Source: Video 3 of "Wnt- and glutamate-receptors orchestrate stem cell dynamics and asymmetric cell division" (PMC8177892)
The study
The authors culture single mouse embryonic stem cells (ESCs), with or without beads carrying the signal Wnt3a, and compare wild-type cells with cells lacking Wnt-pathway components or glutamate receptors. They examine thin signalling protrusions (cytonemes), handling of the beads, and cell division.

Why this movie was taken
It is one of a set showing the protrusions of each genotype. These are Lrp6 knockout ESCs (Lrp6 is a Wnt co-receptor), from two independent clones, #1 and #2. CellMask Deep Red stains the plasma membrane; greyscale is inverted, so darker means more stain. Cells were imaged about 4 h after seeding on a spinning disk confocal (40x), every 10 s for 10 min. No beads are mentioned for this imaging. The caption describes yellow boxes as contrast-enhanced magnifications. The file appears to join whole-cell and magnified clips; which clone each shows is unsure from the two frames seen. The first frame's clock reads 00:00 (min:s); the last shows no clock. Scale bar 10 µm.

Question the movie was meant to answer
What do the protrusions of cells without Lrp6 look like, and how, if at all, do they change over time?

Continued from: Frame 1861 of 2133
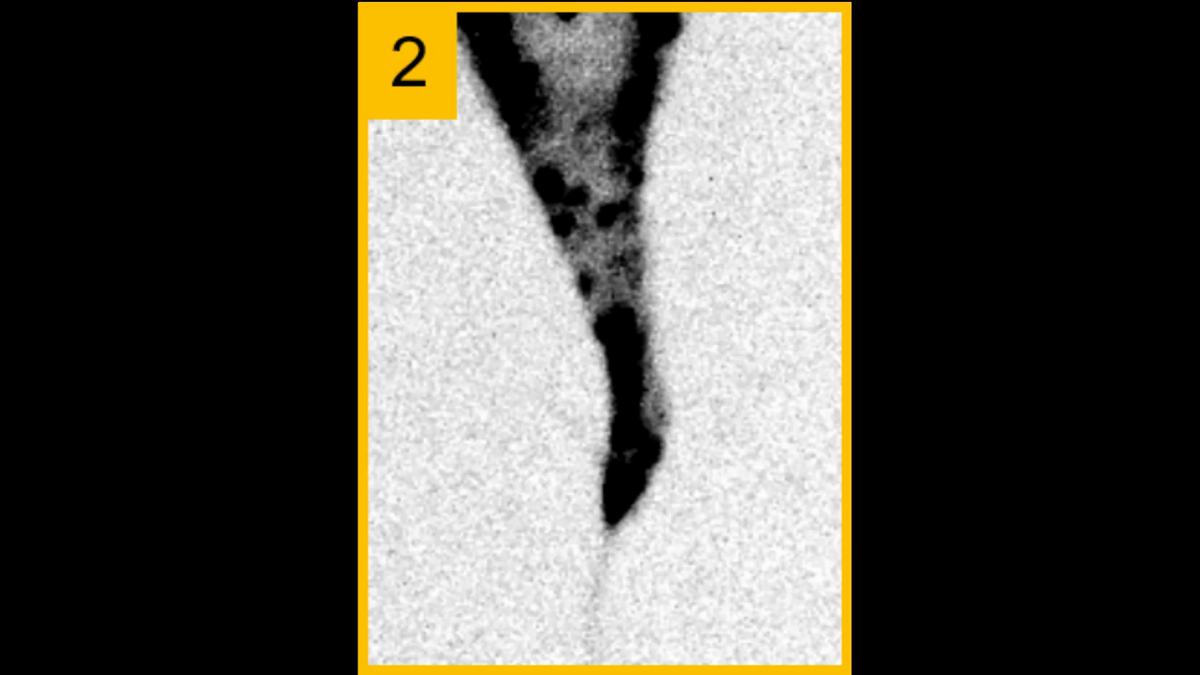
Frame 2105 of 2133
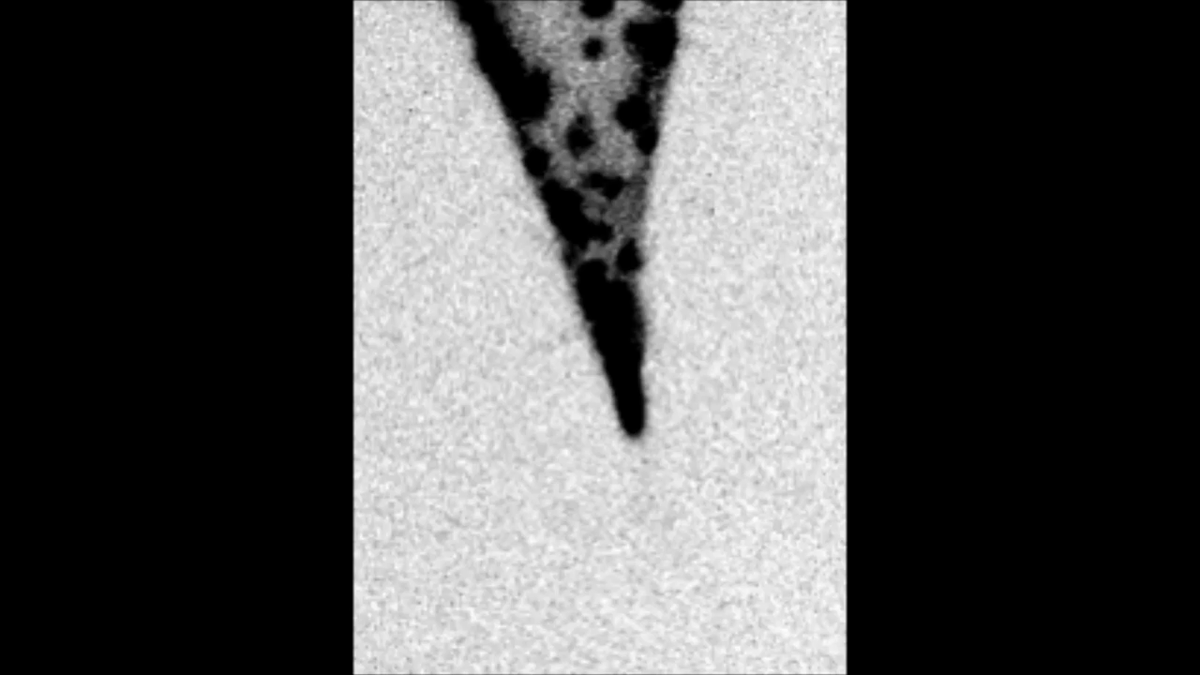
The tail of the clone #2 Lrp6-knockout cell withdraws in steps. The tip bunches up and loses roughly 3 µm in about 80 s, nearly pauses for some four minutes while it smooths, then shortens by about 2 µm more between 06:00 and 08:00. Actomyosin contraction pulling against adhesions that release one after another would give such a stop-start withdrawal, but neither is labelled.

The lone filament stays fixed along the same line for about three minutes while the tip backs off and swings to one side of it, and more of the filament is exposed beside the retreating tip before it fades by about 03:40. That is how a retraction fibre anchored to the substrate behaves, so it was probably not a searching filopodium. The bunched, ragged tip also carries short spikes and a brief oblique filament, with a small stained body just beyond it, perhaps a swelling on a thread or membrane left behind. From about 04:00 new faint strands appear ahead of the shifted tip and come and go; by the end the tip is blunt with no visible filament. The pale flank lobe is lost early, so it was probably a ruffle.

The packed, probably endosomal bodies shift inward with the tip, and more lie behind the shortened column, which suggests that contraction carries the contents back.

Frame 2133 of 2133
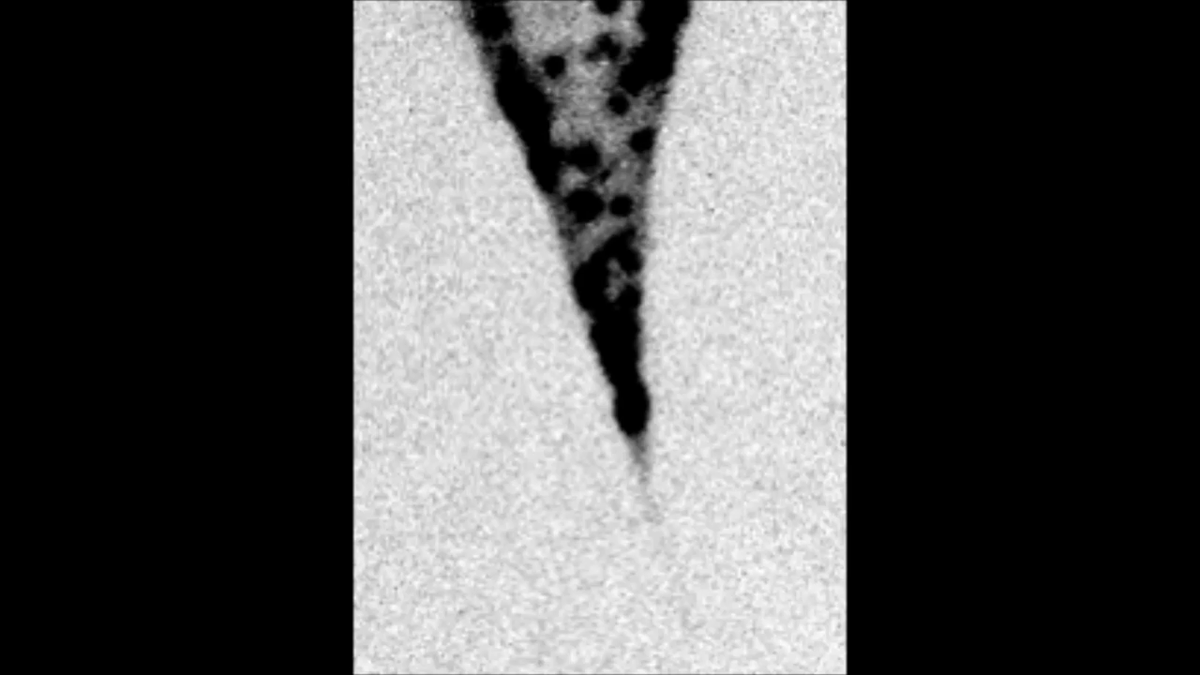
The tail of the clone #2 Lrp6-knockout cell stops withdrawing and probes again. Over the last 100 s the tip nearly holds its place, edging out by less than 1 µm and back, while a barely visible trace ahead of it becomes a short strip, then a filament about 4 µm long with a tapered base. Local actin assembly probably drives this. Because the tip is not backing away here, a fresh retraction fibre is unlikely, although a fibre coming into focus could look similar.

The stained bodies, probably endosomes, keep rearranging: the packed column pinches apart, small bodies separate behind it, and they end partly encircling a paler spot. None visibly enters the filament, so its early growth seems not to need them.

Cells from two clones thus rebuild protrusions within minutes without Lrp6. Whether their rate or length is normal needs wild-type comparison.

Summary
Single ESCs probe their surroundings with thin membrane protrusions, probably extended by actin polymerization and withdrawn by rearward flow, disassembly or contraction; actin was not labelled here, but other work shows that ESC cytonemes are mainly actin (PMC7132109). Lrp6 normally works with Frizzled to receive Wnt3a. Here two spindle-shaped knockout cells, about 55–65 µm long, were each followed for 10 min; the magnified clips replay the same recordings.

The clone #1 cell began with a straight and a hooked protrusion near one end. Both had shortened by 02:20; the straight one was gone by 03:20, and the hooked one's last thin filament by soon after 05:00. Meanwhile a sheet spread from the flank at 02:40 and narrowed by 04:00 into filaments about 5–7 µm long. These withdrew, and new short ones appeared there after 07:00. A small sheet later emerged near the lost protrusions.

The clone #2 cell began with fine filaments, mostly at one end and its shoulder. That end spread a fan at 04:00 that drew out to at least 10 µm by 05:30 and was nearly lost by 07:00. A second veil then condensed into a fork about 8 µm long by 08:30. The opposite tail withdrew in steps, leaving its first filament fixed behind it, then grew a short filament in the last 100 s.

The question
The movie answers this partly. Protrusions without Lrp6 range from faint, straight filaments to thick, hooked or branched processes and short-lived sheets, with filaments roughly 3–10 µm long (frames 181, 501, 805, 1137, 1745). They change within minutes: they shorten, swing, disappear and restart at the same or nearby sites (457, 741, 865, 1041, 1321, 1745, 2133). Not every thin strand is a searching protrusion: the tail's first filament behaved like a retraction fibre (2105). Both clones show the dynamics, so Lrp6 is not required for building or remodelling protrusions. Lrp5 may compensate for other Lrp6 functions.

The movie alone does not show whether number, length, lifetime or speed is normal, because it has one main cell per clone. The single wild-type cell in the paper's Video 1 also spreads sheets and withdraws filaments within minutes, but is longer, about 95 µm, with drawn-out poles. That fits counts in other work: Lrp6-knockout ESCs make about four cytonemes per cell against five, with maximum length shorter, 21 against 30 µm (PMC7132109). The movie cannot test Wnt capture. The paling interior is probably not due to Lrp6 loss, since the wild-type cell pales by a similar fraction; bleaching or focus drift could still exaggerate some losses.

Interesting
1. In the clone #2 fork, separate stained bodies became a continuous shaft behind a faint leading filament (frames 1745–1769). Membrane or endosomes may follow actin outward and thicken the branch. Confidence is low to moderate, since folded surface membrane could look alike. Image LifeAct with Rab5 or Rab11, and block endosome transport.

2. The first cell's straight protrusion left a bulge near its base, while the hooked one crumpled (741). Actin support may be lost faster than membrane is reabsorbed. The shape changes are clear; the cause is a guess. Image actin with a membrane marker, and inhibit formins, Arp2/3 or myosin II separately.

3. In both clones, a broad sheet came first and filaments or branches were left as it narrowed (1041, 1745). Branched actin may seed the bundles of later protrusions. The order is clear in these cells; the mechanism is a guess, and other filaments arose without a visible sheet. Image Arp2/3 and fascin together, inhibit each, and count how often protrusions follow sheets in wild-type and knockout cells.

